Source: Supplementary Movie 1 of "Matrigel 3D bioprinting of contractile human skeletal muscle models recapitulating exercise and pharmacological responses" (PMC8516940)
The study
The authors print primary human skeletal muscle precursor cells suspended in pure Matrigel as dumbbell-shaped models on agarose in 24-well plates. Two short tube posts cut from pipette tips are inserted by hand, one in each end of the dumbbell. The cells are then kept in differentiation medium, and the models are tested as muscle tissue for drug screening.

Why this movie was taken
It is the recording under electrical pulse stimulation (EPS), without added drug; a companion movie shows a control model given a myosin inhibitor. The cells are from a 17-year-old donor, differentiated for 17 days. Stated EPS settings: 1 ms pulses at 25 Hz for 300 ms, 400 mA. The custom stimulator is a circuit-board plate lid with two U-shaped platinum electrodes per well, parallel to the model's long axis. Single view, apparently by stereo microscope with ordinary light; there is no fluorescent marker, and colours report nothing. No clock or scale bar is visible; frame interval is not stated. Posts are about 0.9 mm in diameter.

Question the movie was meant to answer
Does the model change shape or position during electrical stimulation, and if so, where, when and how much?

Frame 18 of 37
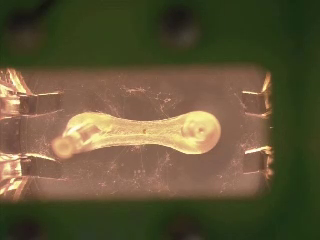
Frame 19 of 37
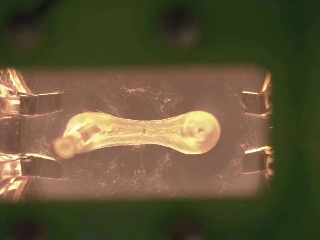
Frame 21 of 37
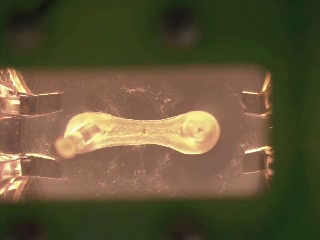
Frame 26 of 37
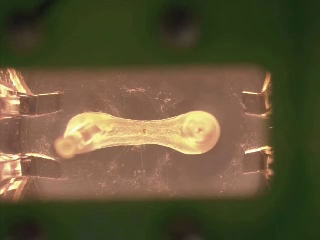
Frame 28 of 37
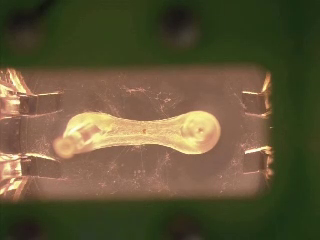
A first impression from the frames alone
One coordinated contraction: both anchored ends draw inward together, peak together and release together. Seen: after 17 still frames, both ends start inward in frame 18, are closest at about frames 22-24 (roughly 3% shortening between anchors) and return to a near-rest position by about frame 33, while the substrate debris stays still. Known: field pulses depolarise myotubes without nerve, and calcium release then drives myosin. Inference: myotubes along much of the length are recruited within about one frame and are mechanically coupled well enough to move hand-placed posts. This is the main functional result: the printed tissue works as a muscle. Pulse timing is not shown, so a spontaneous contraction is not strictly excluded.

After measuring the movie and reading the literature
Printed human muscle shortens and relaxes once
A strip of lab-printed human muscle stays still, then pulls both of its end posts inward together by about 4% of its length and relaxes; the authors report this as electrically triggered contraction, although the movie does not show when the pulses came.

What the movie cannot show comes first. There is no pulse marker, no frame interval and only one event, so time-locking and repetition could not be tested.

What is seen is clear. A printed human muscle strip held between two loose posts is still for 17 frames. In frame 18 all seven timed sites move: the leaning post and tissue beside it go right, the upright post and tissue beside it go left. The ends are closest at frames 22-23. Post-to-post distance is then 4.0% shorter measured from the leaning post's tip, or 3.5% from its base. The sites rise within 0.6 frame of one another and fall within one. Release is slower than onset, and about 0.6% shortening remains when the file ends. Debris away from the tissue stays within about 0.1 px, which rules out drift. The first reader's 'debris stays still' needs narrowing: patches with strands beside the tissue shift by up to about 1 px with the contraction.

In the one control movie (blebbistatin), posts and tissue stay within 0.05 px from frame 10 on, and the tracker recovers an artificial half-pixel shift. Though labelled a littermate, it is probably the same well at another time: four of four patches match better than flipped decoys, one by a small margin. Pulse delivery in it is not visible.

The best explanation is an evoked, myosin-driven contraction. That cause rests on the paper, not on these pixels: the legend says EPS-induced, and blebbistatin and TTX block is reported. A spontaneous contraction is not strictly excluded, because the authors saw those bend posts too.

One inference goes too far. Simultaneous movement of both ends does not show that myotubes along the length were recruited within a frame, since any shortening segment of a taut strip pulls both ends. The middle converges, but the stretch next to the upright post does not shorten, and local strain measurements disagreed with each other. Greater travel at the leaning post is probably looser anchoring, untested.

This is the source paper's own result. None of its six main figures plots displacement from the movie, so only the numbers are added. Stimulated human engineered muscle bending its support is also known from myobundles (PMC4337710) and two-post tissues (PMC12487923). Two labels conflict: single twitch in the text against a 25 Hz train in the legend, and a 17-year-old donor at day 17 although that donor's models reportedly all ruptured earlier. Interest as a new finding is low.

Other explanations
1. Spontaneous contraction of the whole model: about 5%. For: the paper reports occasional spontaneous contractions with post bending, and no pulse marker is visible. Against: the file is labelled as an EPS recording.
2. Direct electrical or electrode force on posts or medium: about 2%. For: small electrode-image shifts, pulse delivery in Movie 2 not visible. Against: electrode images do not lead the tissue, decay outlasts rise, and the paper reports block by blebbistatin and TTX.
3. Stage drift, camera motion or refocus: under 1%. Against: the two ends move in opposite directions while distant debris stays within about 0.1 px.
4. Compression artefact or spliced frames: under 1% for the main event. Compression probably does affect fine texture (frames 35-37), and Movie 2 has a whole-frame jump at frames 47-48 without displacement, consistent with a keyframe.

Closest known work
PMC8516940 (source; text passages and all main figures opened): the same event, reported as EPS-induced contraction with force data and blockers. What is left over is only the tracking numbers.
PMC4337710 (opened, passages): human primary myobundles contract spontaneously and on electrical stimulation, bending their frame (Video 2), with twitch fusion to tetanus. Same phenomenon; hydrogel-moulded, not printed.
PMC12487923 (opened, passages): human 3D muscle on two posts in a 24-well stimulator, twitch and tetanic contraction measured by pillar deflection. Same readout; later paper, moulded tissue.
PMC11464147 (not opened; abstract listing only): stimulated human Biowire II muscle with twitch and tetanic force.

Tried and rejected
Phase correlation underestimated post motion because static background dominated; replaced by template matching. A dense strain map was rejected: windows jumped or hit the search limit. The first same-well test used a flat flipped patch that also matched (0.97); repeated with high-passed patches and local search. Electrode motion as a pulse marker was rejected: tiny and not leading the tissue. The claim that all substrate debris is still was tested and narrowed to distant debris. Absolute timing was not attempted: frame interval unknown. A lasting contracture was not pursued: the file ends too soon.

